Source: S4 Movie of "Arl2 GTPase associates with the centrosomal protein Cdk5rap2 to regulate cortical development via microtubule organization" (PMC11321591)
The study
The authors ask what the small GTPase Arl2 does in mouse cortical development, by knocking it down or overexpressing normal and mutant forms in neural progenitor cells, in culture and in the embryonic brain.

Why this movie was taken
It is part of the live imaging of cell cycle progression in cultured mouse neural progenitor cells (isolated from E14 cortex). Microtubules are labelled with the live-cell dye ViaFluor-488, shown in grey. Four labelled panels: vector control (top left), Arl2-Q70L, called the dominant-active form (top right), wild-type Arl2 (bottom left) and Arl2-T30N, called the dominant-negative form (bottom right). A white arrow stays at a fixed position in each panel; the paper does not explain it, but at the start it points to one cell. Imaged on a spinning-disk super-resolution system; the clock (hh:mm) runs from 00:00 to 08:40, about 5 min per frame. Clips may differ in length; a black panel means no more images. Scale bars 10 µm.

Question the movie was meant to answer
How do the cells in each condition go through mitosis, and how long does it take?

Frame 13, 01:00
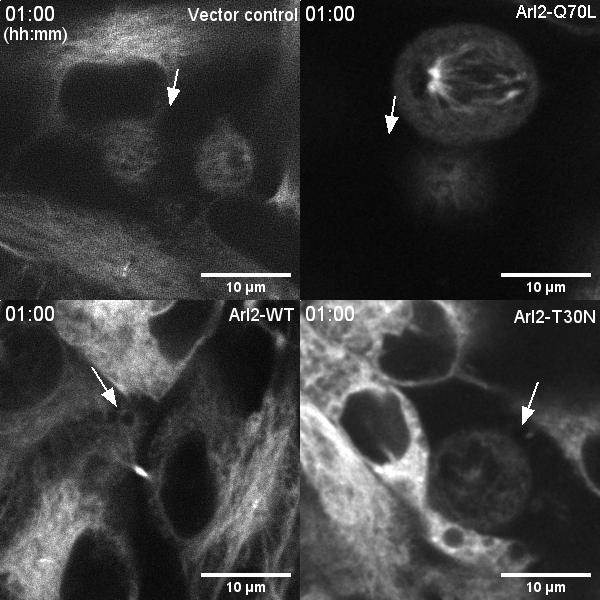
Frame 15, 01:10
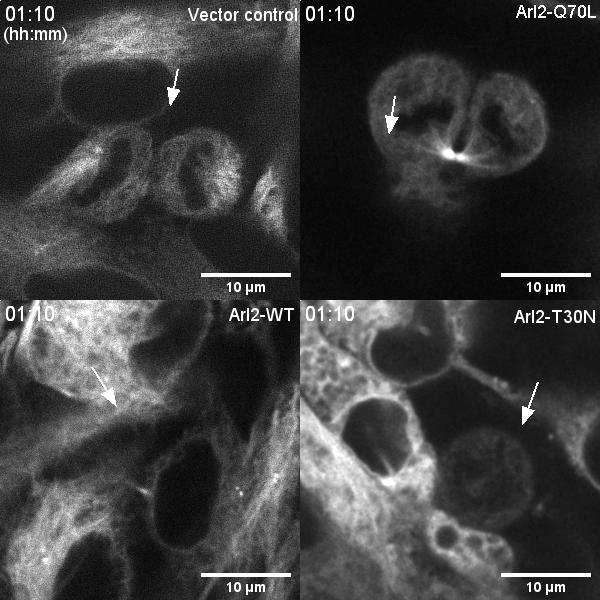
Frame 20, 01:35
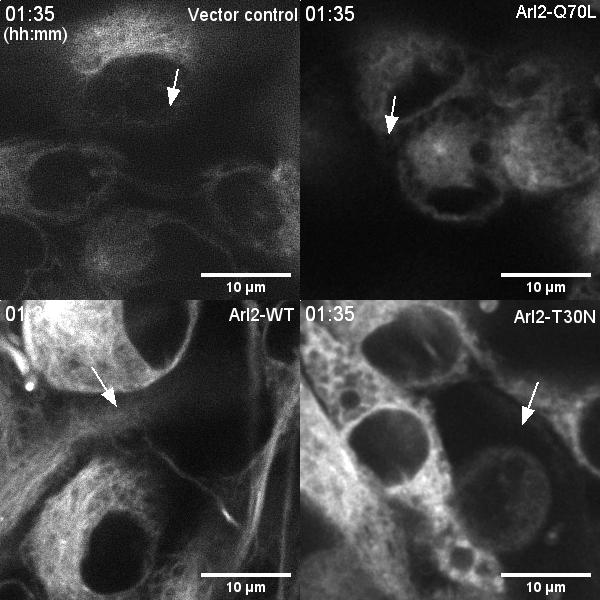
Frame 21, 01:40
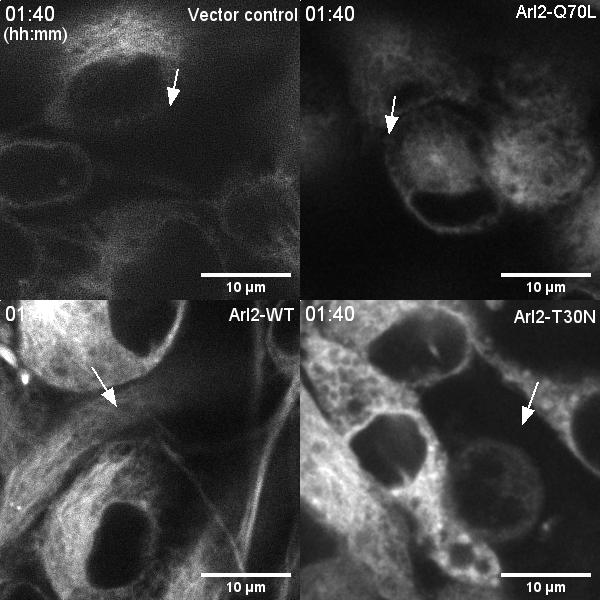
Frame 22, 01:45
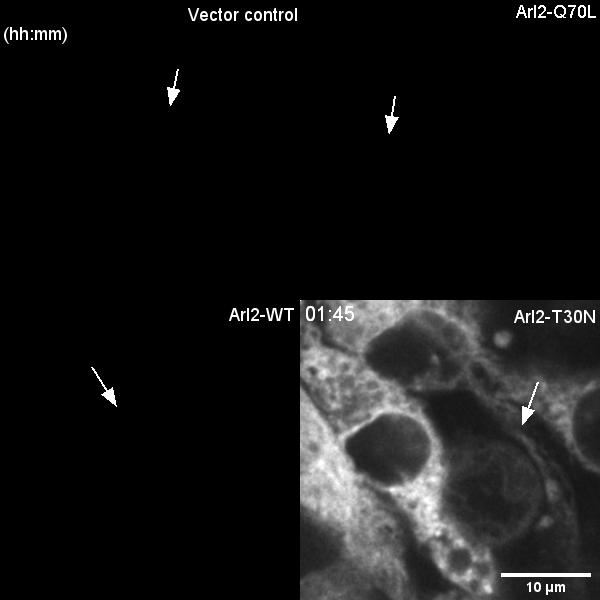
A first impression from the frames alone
Two separated asters form in prophase, then vanish at envelope loss; no spindle is seen for about 4 h. By the notes, two opposed asters about 8 µm apart stand beside the nucleus at 00:45. The nucleus is gone by 00:50 and the cell stays round and faint, with no poles or furrow, until about 04:55. In the same movie the other three cells go from envelope loss to midbody in about 25-60 min. Centrosome separation therefore appears intact, and the failure falls at the moment the envelope opens. Inference: the loss of interphase polymer, dilution of tubulin into the nuclear volume and the mitotic rise in microtubule turnover may expose a tubulin shortage that interphase hides. One cell, one slice, and no expression marker in the displayed channel.

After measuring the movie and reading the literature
Two asters fade; cell exits mitosis undivided
In one filmed mouse neural progenitor from the blocked-Arl2 group, two microtubule asters separate normally, but when the nucleus opens they dwindle over about 20 minutes, no spindle is seen in the imaged slice for about 4 hours, and the cell then flattens again with one misshapen nucleus and no visible division.

What is missing comes first. There is one filmed T30N mitosis, in one slice every 5 min, without chromosome or centrosome markers, and the only other movie with a comparable event (S3, knockdown) does not repeat it: its rounded cell keeps dense filaments. Cause is untested.

Within that one cell the first reader was largely right, with one correction. At 00:45 two microtubule foci flank the intact nucleus, 7.8 µm apart, so asters had formed and separated. Five minutes later the nucleus has opened. The asters weaken sharply but do not simply vanish: a lambda-shaped bundle and a weak opposite spot stand 8 µm apart at 00:50, lines cross the former nucleus at 00:55, one central focus with arms is present at 01:00, and two weak spots 2.2 µm apart at 01:05. Peak contrast falls from about 34-49 grey levels to 14-18 over those frames, then to 4-10.

From then until about 05:00 the cell is round and faint. None of 34 scored frames passes a focus score passed in 6 of 8 control, 9 of 10 Q70L and 3 of 3 valid WT mitotic frames. The threshold was set afterwards, and weak control frames overlap with the T30N values; the difference lies in persistence for four hours. At 05:05-05:35 the cell flattens with a single lobed nucleus and no furrow or midbody in view. I infer mitotic slippage.

The best reading is failure to build or keep mitotic microtubules from envelope opening onward. The paper's data fit in part: T30N cells keep a moderately reduced interphase array but barely regrow microtubules, and fixed T30N PH3+ cells show clustered gamma-tubulin. But Q70L shows similar fixed-cell defects and its cell here divides normally, which counts against a simple link. Tubulin supply versus Cdk5rap2/gamma-tubulin nucleation is undecided, and dilution into the nuclear volume is pure inference.

The paper shows this very cell in Fig 4C, including the two-aster prophase and a red mCherry-labelled view, and plots the long duration. It names the spindle-less stage 'Metaphase' and the undivided reflattening stage 'Telophase'; the pixels support neither. The passages read do not describe the aster sequence or the exit.

M-phase arrest after ARL2 loss, and prometaphase arrest with sparse microtubules after gamma-tubulin complex loss, are already described. This is a single-cell case of a known kind, useful for its timing and for how Fig 4C should be read.

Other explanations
1) Spindle outside the slice (15-20%). For: even the Q70L cell scores only 0.72 at frame 4 and control 0.54 at frame 8. Against: low in 34 of 34 scored T30N frames over 4 h as the cell shifts; the slice passes the central dark, presumed chromosome, region; no division follows.
2) Pole collapse to a monopole rather than polymer loss (25%, overlaps). For: one central focus at frame 13, spots 2.2 µm apart at frame 14, clustered gamma-tubulin in S4A Fig. Against: a stable monopole should keep a bright aster; none is seen after frame 14.
3) Phototoxicity or sick culture (10-15%). For: vacuolated neighbour and debris. Against: the cell recovers microtubules; group effect in Fig 4D.
4) Dye or display dimness (10%). For: whole-panel dropouts. Against: neighbours stay bright while this cell fades (frames 10-32); spindles are bright in other rounded cells.
5) Cell does not express T30N (under 10%). Against: Fig 4C shows red signal labelled mCherry over it; the movie itself has no such channel.

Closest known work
Nearest outside the source paper: PMC13082017 (opened, passages; preprint): gamma-tubulin complex loss before mitosis gives prolonged prometaphase arrest with few, poorly organised microtubule masses; different genes; no two-aster sequence in the passages read. Left as new: the live order (separate, weaken over about 20 min, exit undivided) in 1 T30N cell.
PMC11321591 (source, opened): same cell, long duration, spindle defect. 
PMC9340879 (opened, passages): ARL2 knockdown, cyclin B accumulation and M-phase arrest; same gene, no live asters. 
PMC2809749 (opened, passages): TBCD depletion, spindle and pole-cohesion defects; overexpression destroys the network. 
PMC3196536 (opened, passages): TBCC depletion, metaphase block, multipolar spindles, death. 
PMC3899370 and PMC2913242: abstracts in search only.

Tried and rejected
Abrupt vanishing at envelope loss: rejected, remnants in frames 11-14. Missing expression marker: Fig 4C supplies one. 'Telophase' in Fig 4C as division: rejected, one lobed nucleus and no midbody in frames 62-81. Repeat in S3: not found. Whole-panel dimming as cause: rejected, hours later. Scoring with larger circles picked up bright neighbours in T30N frames 9-10. WT frame 5 (circle off the cell) and arrow-contaminated Q70L peaks in a check: discarded. Cytoplasmic intensity drop as a measure of polymer loss: not relied on.

